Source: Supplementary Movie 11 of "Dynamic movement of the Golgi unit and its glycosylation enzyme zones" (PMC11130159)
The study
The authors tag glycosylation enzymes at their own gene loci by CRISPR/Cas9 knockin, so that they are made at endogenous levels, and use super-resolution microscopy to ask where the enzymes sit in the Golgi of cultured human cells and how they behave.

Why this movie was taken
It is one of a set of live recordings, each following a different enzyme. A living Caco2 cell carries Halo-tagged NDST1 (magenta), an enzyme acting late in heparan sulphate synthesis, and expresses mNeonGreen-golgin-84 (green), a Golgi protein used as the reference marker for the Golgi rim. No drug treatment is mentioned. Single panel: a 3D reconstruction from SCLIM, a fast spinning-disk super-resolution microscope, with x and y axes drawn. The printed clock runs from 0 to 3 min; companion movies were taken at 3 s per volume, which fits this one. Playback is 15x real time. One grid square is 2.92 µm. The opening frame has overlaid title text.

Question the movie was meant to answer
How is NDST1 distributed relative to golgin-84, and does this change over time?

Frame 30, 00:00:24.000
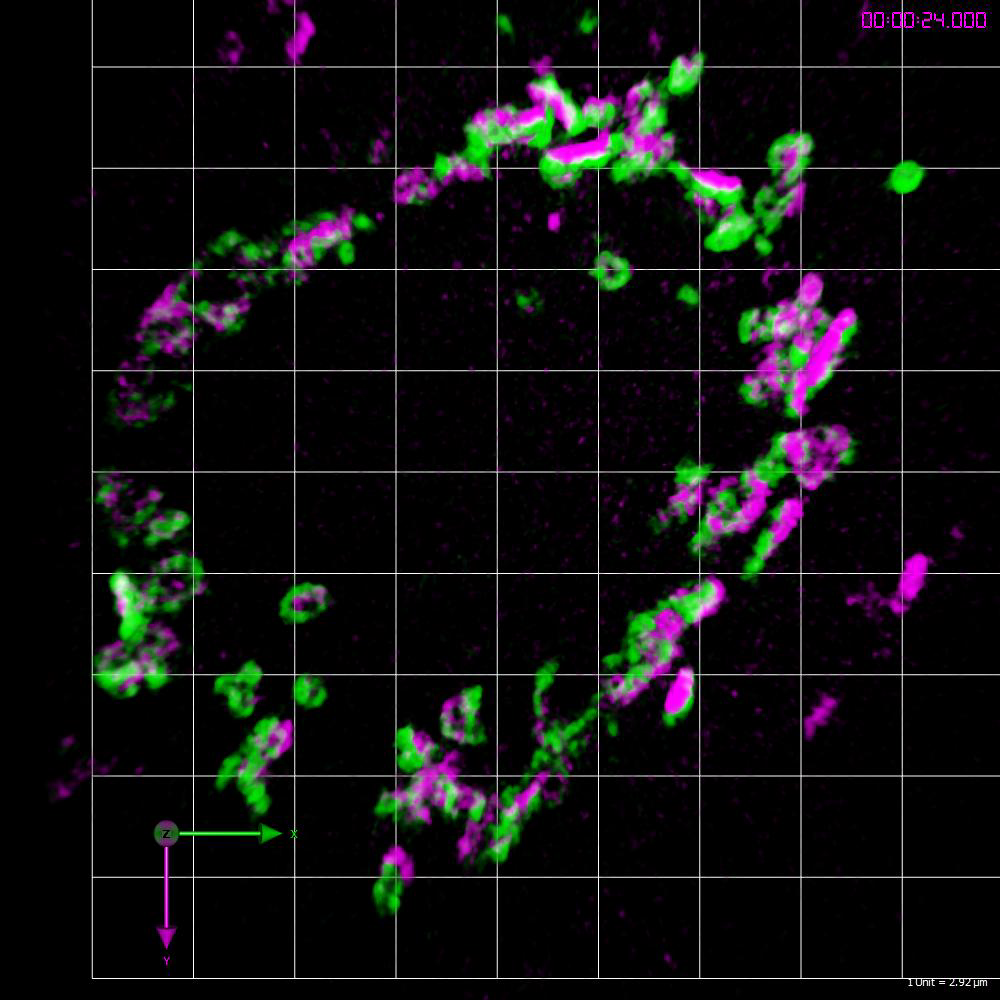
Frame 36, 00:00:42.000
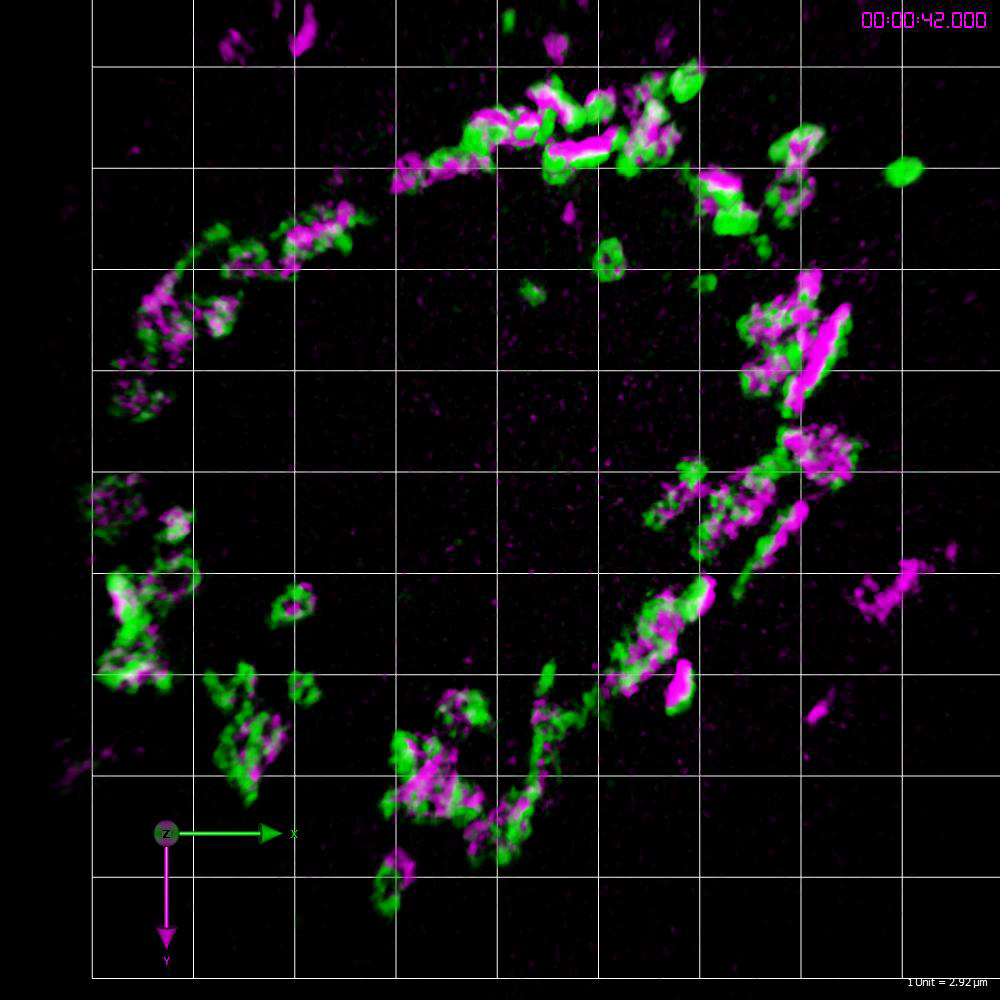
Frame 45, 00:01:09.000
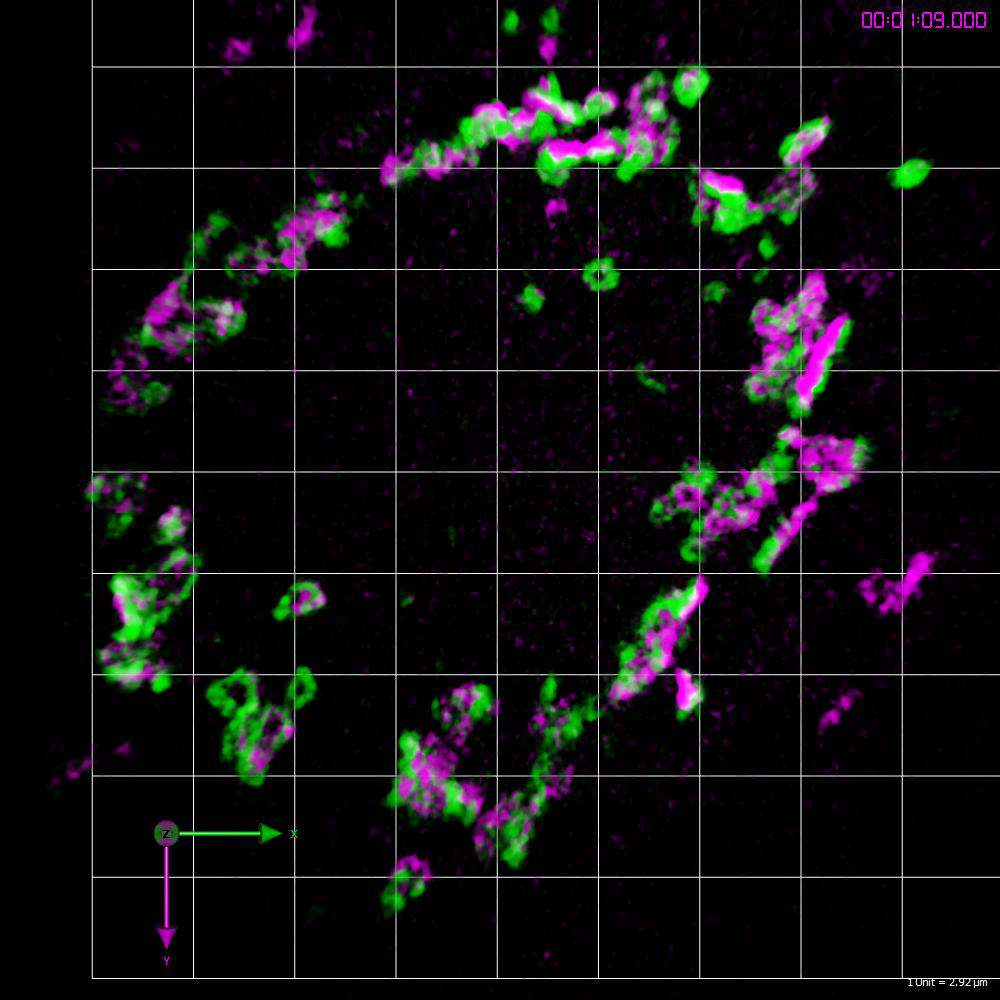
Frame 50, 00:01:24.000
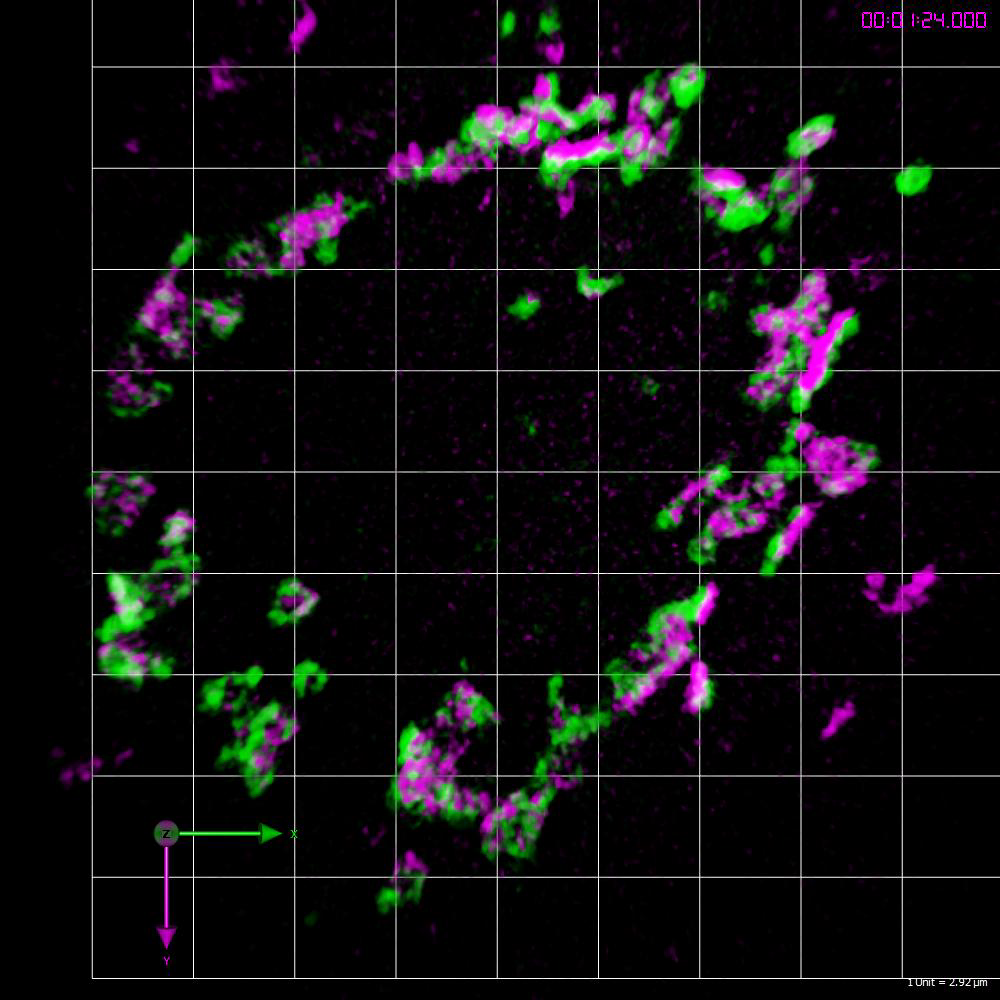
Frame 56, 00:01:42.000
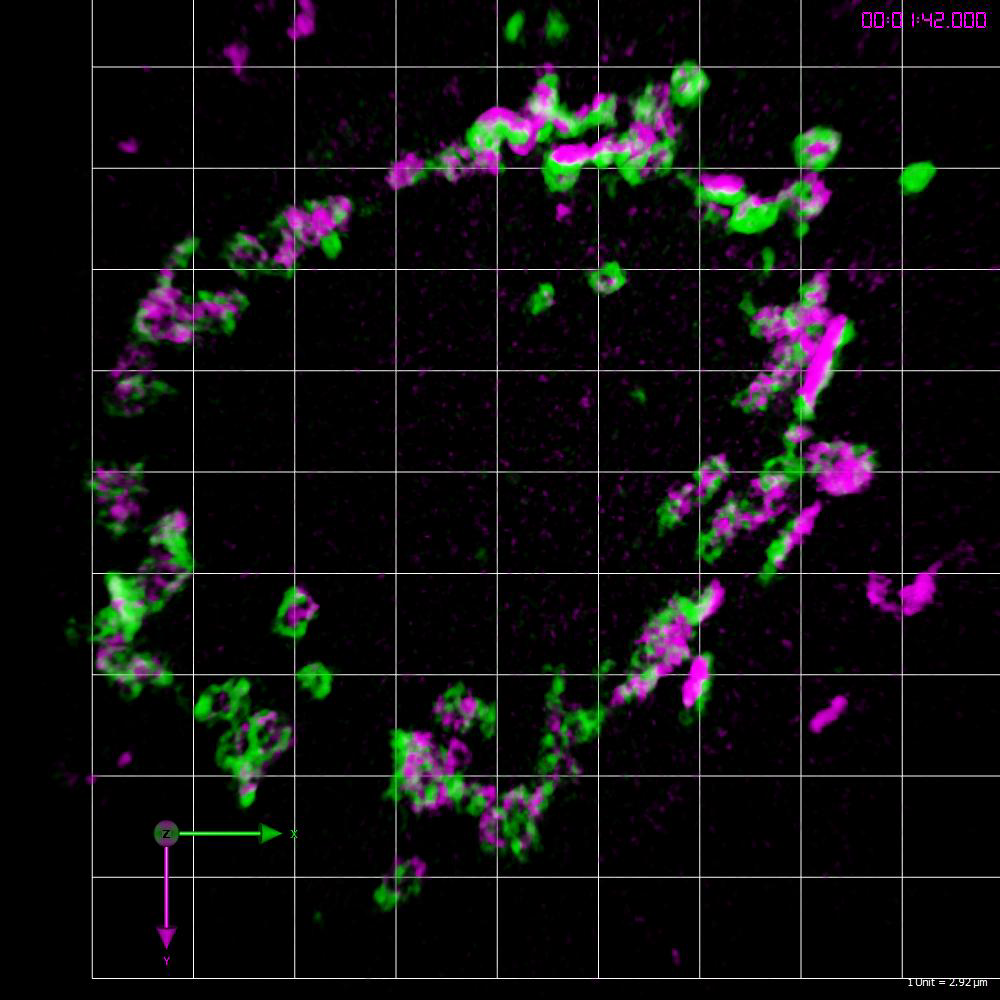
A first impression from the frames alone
A mini-stack ring puts out a golgin-84 tail with little NDST1, and a free tubule follows. Seen: the round ring at 1:00 has a thin, beaded golgin-84 tail at 1:06. At 1:09 the ring is round again and a tubule of similar length lies a few micrometres further in, with no clear NDST1. Spots follow at 1:15 and later. Established: golgin-84 is a membrane-anchored tether of cisternal rims, expected to capture carriers rather than leave as a prominent component of a long tubule. Inference: the rim may shed tubular membrane that carries the tether and leaves the enzyme behind, which would be selective export or rim recycling. The break falls between volumes.

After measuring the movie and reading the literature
Golgi ring appears to shed an enzyme-poor tubule
Once in this movie, a small ring of Golgi membrane grows a thin tail of the rim protein golgin-84 with little of the enzyme NDST1, and 3 s later a free tubule lies nearby; the paper already shows rim tails being cut off, and one event cannot tell sorting from chance.

One event in one cell. A small isolated Golgi ring marked by golgin-84 is round at 1:00, has a thin tail at 1:03 and 1:06 that lengthens by about 0.4 µm, and is round again at 1:09, when a bent free tubule 1.2 µm long lies about 1.9 µm from where the tail had been. The first reader's description holds, except that the tail starts one volume earlier.

What cannot be tested here comes first. The break falls between volumes, so identity of tail and tubule is inferred. Raw intensities, faster imaging, endogenous golgin-84 at this speed and motor inhibition are all missing.

Is the tubule the tail? Probably, 80%. The neck is dimmer than ring and tail at 1:06. Tail and tubule carry similar green, 25k and 28k. The central interior held no free golgin-84 object in any of the 23 preceding volumes, though I chose that region afterwards. Ring loss is not shown: the ring's brightness fluctuates more than the tail's content.

Is the enzyme left behind? Evidence is divided. For: the tail's NDST1-to-golgin-84 ratio is 0.09, and the whole ring is never below 0.157 in 61 volumes. Area-matched arcs of the ring's own rim are that low in only 8% of pre-event samples at 277 px, and 12% at 212 px; my first, smaller patches overstated this as 19%. A spot that persists after the event stays at 0.103. Against: the tail's NDST1 is borderline rather than absent (P about 0.06). The free tubule's ratio, 0.173, is above background and inside the ring's range. Rims of two neighbouring units are as poor in 18-38% of arcs. Filtering, deconvolution and opacity rendering could hide weak enzyme. I give chance sampling of a patchy rim about 50% and sorting about 30%.

Does it repeat? Movie 5 shows rim tails elongating and leaving, with golgin-84 alone. In Movie 10 one bulb that separates and joins another unit holds almost no XYLT2, 0.006-0.017 against 0.14-0.19 overall. In Movie 9 a detaching unit carries GALNT6. No second thin enzyme-poor tubule was seen.

What is known? Fig. 5c reports that part of the rim elongates, is cleaved and is transported away. PMC5267433 finds golgin-84 itself in captured carriers and suggests some lack GalNAc-T2, so golgin-84 on a carrier is not surprising. What remains is a single live example with NDST1 low in the tail: a new case of a known kind, whose cause is untested.

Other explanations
(1) Selective export or rim recycling leaving enzyme behind, about 30%. For: tail ratio about a third of the ring median; 8% area-matched arcs; spot 0.103; Movie 10 bulb; indirect evidence in PMC5267433 for golgin-84 carriers poor in GalNAc-T2. Against: n=1; free tubule 0.173; neighbouring rims are often that poor.
(2) Tail retracted and the free tubule came from elsewhere, about 20%. For: 3 s gap, 1.9 µm jump, a second spot beside the right ribbon at 46. Against: empty interior before, matched size and brightness, dim neck.
(3) Incoming carrier touching the ring, under 10%. Against: tail lengthens outward from a ring that had none.
(4) Overexpressed golgin-84 (electroporated the day before): not excluded; the endogenous movie is too slow to test this event.
(5) Display: median filter, inverse-filter deconvolution, 3D opacity and codec colour loss may hide weak red under green. Cannot make the tail; could make it look enzyme-poor.

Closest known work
Nearest for the event: PMC11130159 (source, opened): rim elongates, is cleaved and leaves, same marker and rate; lacks an enzyme channel. Nearest for the content: PMC5267433 (passages opened): golgin-84 captures intra-Golgi vesicles, and golgin-84 is itself found in captured carriers; a GMAP-210 mutant result suggests a population 'containing golgin-84 but not GalNAc-T2 and giantin'. This removes the premise that golgin-84 should not ride on carriers; it differs in being fixed, relocated-tether vesicles, not NDST1. PMC4530959 (passages opened): matrix proteins in Golgi tubules under brefeldin A; with PKA inhibitors tubules hold matrix proteins and resident enzymes. PMC8727025 and PMC3787390: listings only. Left as new: one live two-colour example with NDST1 low in the tail.

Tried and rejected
Ring mass loss as proof of export: ring fluctuates more than the tail's content. Half-area rim patches (19%, 44%): replaced by area-matched arcs, which favour depletion more (8%, 24-38%). Free-spot counts near the ribbon: segmentation merges at edges. Top-right bright blob as reference: my box missed it in most frames. Movie 10 ratio uses boxes placed by eye in a perspective view, one event. First script failed on import; one Movie 9 row repeated a single frame.

